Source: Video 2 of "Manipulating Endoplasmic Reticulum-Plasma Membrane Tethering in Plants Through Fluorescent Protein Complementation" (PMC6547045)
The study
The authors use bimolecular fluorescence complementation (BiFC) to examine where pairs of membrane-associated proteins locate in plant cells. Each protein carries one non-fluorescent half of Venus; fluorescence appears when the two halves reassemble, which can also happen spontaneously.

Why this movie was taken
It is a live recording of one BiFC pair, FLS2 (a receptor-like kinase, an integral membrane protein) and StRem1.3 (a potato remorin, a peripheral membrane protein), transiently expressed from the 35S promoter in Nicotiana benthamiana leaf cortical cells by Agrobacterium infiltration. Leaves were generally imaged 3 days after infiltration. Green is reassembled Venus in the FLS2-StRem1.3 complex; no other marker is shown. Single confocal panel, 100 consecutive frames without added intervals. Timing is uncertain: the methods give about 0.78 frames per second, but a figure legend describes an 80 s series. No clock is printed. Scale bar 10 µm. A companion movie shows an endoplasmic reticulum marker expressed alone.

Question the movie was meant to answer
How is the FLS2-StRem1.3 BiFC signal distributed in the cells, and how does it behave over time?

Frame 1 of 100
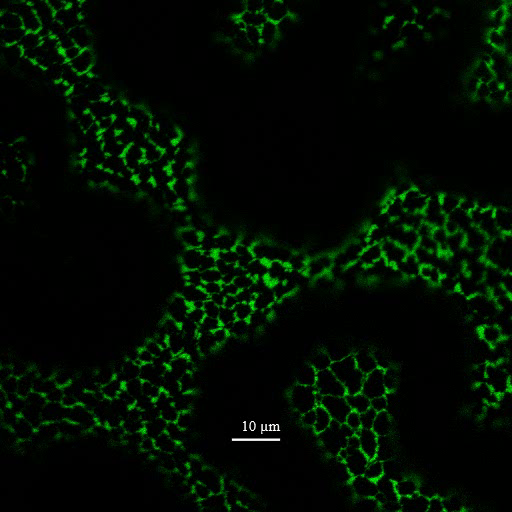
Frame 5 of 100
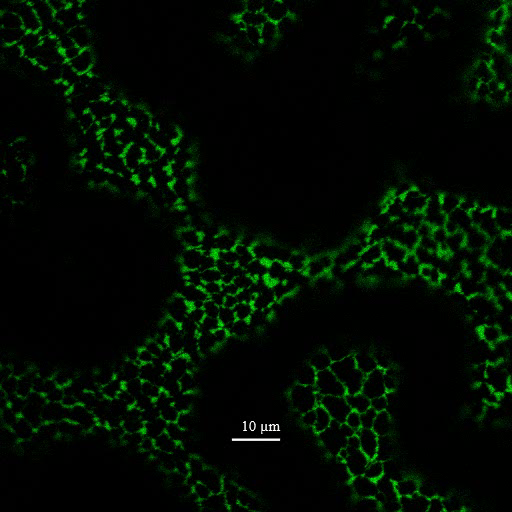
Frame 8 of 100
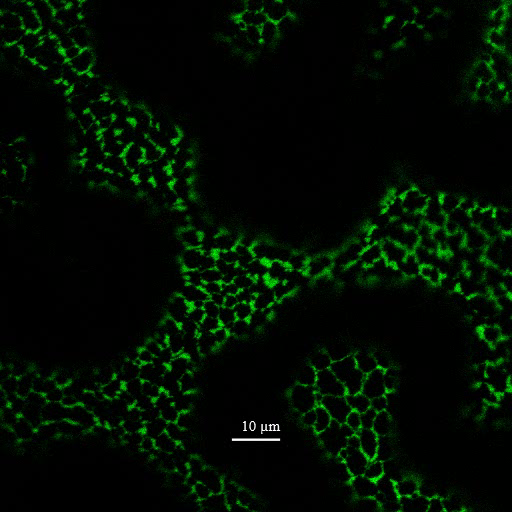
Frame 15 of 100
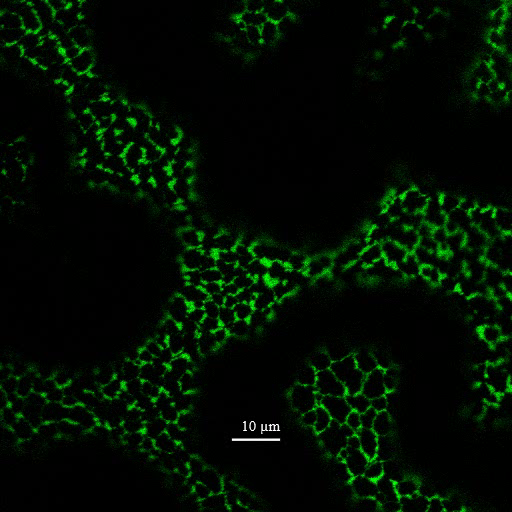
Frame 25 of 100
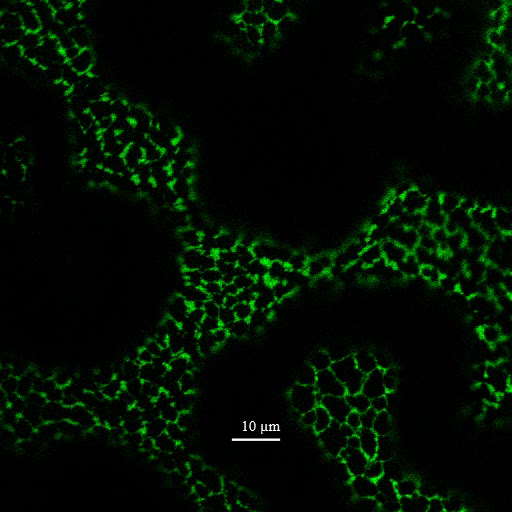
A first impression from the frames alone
The labelled ER-like network is almost completely immobile for the whole recording. Seen: the same junctions, rings, bent strands and patches are in frame 1 and frame 100, with no tubule growing, sliding, fusing or retracting in any sampled interval, including consecutive frames 71 to 77. Known: plant cortical ER usually remodels within seconds under actin and myosin, and the earlier notes report that the companion ER marker movie does move. Inference: the membrane is held firmly, plausibly because practically irreversible Venus reassembly joins FLS2 in the ER to remorin on the plasma membrane. The label would then be altering the organelle it reports. Low actomyosin activity in these cells is the alternative.

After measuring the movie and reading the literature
Split fluorescent tag pins a membrane network still
In one movie, all six measured patches of a membrane network labelled by a split fluorescent protein stayed in place for 100 frames while an ordinary endoplasmic reticulum movie remodelled strongly, which the source paper already reports and attributes to artificial tethering to the plasma membrane.

What is untested comes first. This movie has one channel, so it cannot show whether unlabelled ER in these cells moves, whether the cells stream normally, or what holds the label. No motor inhibitor, electron microscopy or reversibility test exists in the paper, and the FLS2 anchor-mutant control has no kymograph.

The observation itself is sound. In 6 of 6 patches of the one FLS2-StRem1.3 movie the network keeps its layout, and 109 of 109 tiles stay above 0.9 in early-late correlation. Tile displacements are at most 0.28 px, about 58 nm. A one-pixel shift would have been detected in the large patches, less surely in two at the edge. Drift and repeated frames are excluded. 'Almost completely' is the right wording: correlation is slightly below the noise ceiling, so small changes in focus, gain, bleaching or position remain possible.

The ER marker movie gives the contrast: 88 of 127 tiles fall below 0.8, though 11 stay above 0.9, so ordinary ER has still parts too. About 94% of the BiFC skeleton is retained against 54-59%. With one movie each, in different cells, this is a contrast and not a cause.

The source paper supplies most of the causal evidence, and reports the finding with this very movie. A co-expressed ER marker is straighter where it meets the green signal, with modest wandering elsewhere in the one transect shown. Twelve of 12 other integral proteins paired with remorin give straight kymographs, whereas four of four peripheral proteins give smooth signal. Removing remorin's membrane binding makes the SYT1 ER anchor move and returns FLS2 to a smooth plasma-membrane pattern. The complexes lie against the plasma membrane. The authors conclude that the pair acts as an artificial tether and call it an overlooked artefact.

So tethering is the likeliest reading, about 0.85. The narrower claim I keep is that the labelled membrane is immobile in this recording; 'the ER is immobile' goes too far, since the authors saw unlabelled portions move. That irreversible Venus assembly is the reason is assumed, and the companion paper's direct fusions also tether. Labelling of natural still contacts is harder to exclude than low motility, because SYT1 sites are also stable.

Against the nearest opened paper, which is the source itself, only the numbers and the equal stillness of tubules and junctions remain as new, and the latter has a trivial alternative. Real, largely well interpreted, and already published.

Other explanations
(1) Low actomyosin activity or unhealthy cells, about 0.07. For: no viability or streaming marker, different cells in the contrast movie, 11 of 127 ER marker tiles also still. Against: some unlabelled ER wanders in a co-expressing cell, stated by the authors and visible but modest in 1 transect; StRem1.3* control with SYT1n wanders.
(2) The label sits on existing, naturally still ER-PM contacts and does not itself hold them, about 0.07. For: colocalises with SYT1, and SYT1-YFP also gives straight kymographs. Against: near-continuous coverage that merges at higher expression; smooth signal when either partner is missing. The co-expressed ER marker being stiller does not separate this from tethering.
(3) Recording artefact, under 0.01. Against: every frame pair differs; the companion movie of the same paper shows motion.

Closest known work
PMC6547045 (opened): the same movie, observation, ER marker contrast and tethering interpretation; new here are only numbers and the junction/tubule split. PMC6662526 (opened, passages): same group; BiFC complexes or full-length chimeric fusions with StRem1.3 tether multivesicular bodies and tonoplast to the plasma membrane; different organelle, and split Venus is not required. PMC5100027 (opened, passages): SYT1 stabilises cortical ER and VAP27-1 contacts; a natural tether, no BiFC. PMC4033215 (not opened; search opening only): myosin XI-K tail raises the persistent ER area, so low motility by another route is a real possibility.

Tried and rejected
A single kymograph is a poor test: one line I chose in the ER marker movie was also mostly vertical. Raw consecutive-frame correlation falls with rising noise (0.994 to 0.980), so averaged blocks with odd/even ceilings were used. Optical flow (0.12 against 0.35 px median) is near its noise floor in the main movie. Tile shifts in the ER marker movie (90th percentile 13.8 px) mean loss of match, not speed. 'No foreground below 0.8' holds only for the tighter mask; the wider one reaches 0.754 at an edge. Drift, repeated frames, saturation and the brightness ramps do not explain the stillness.

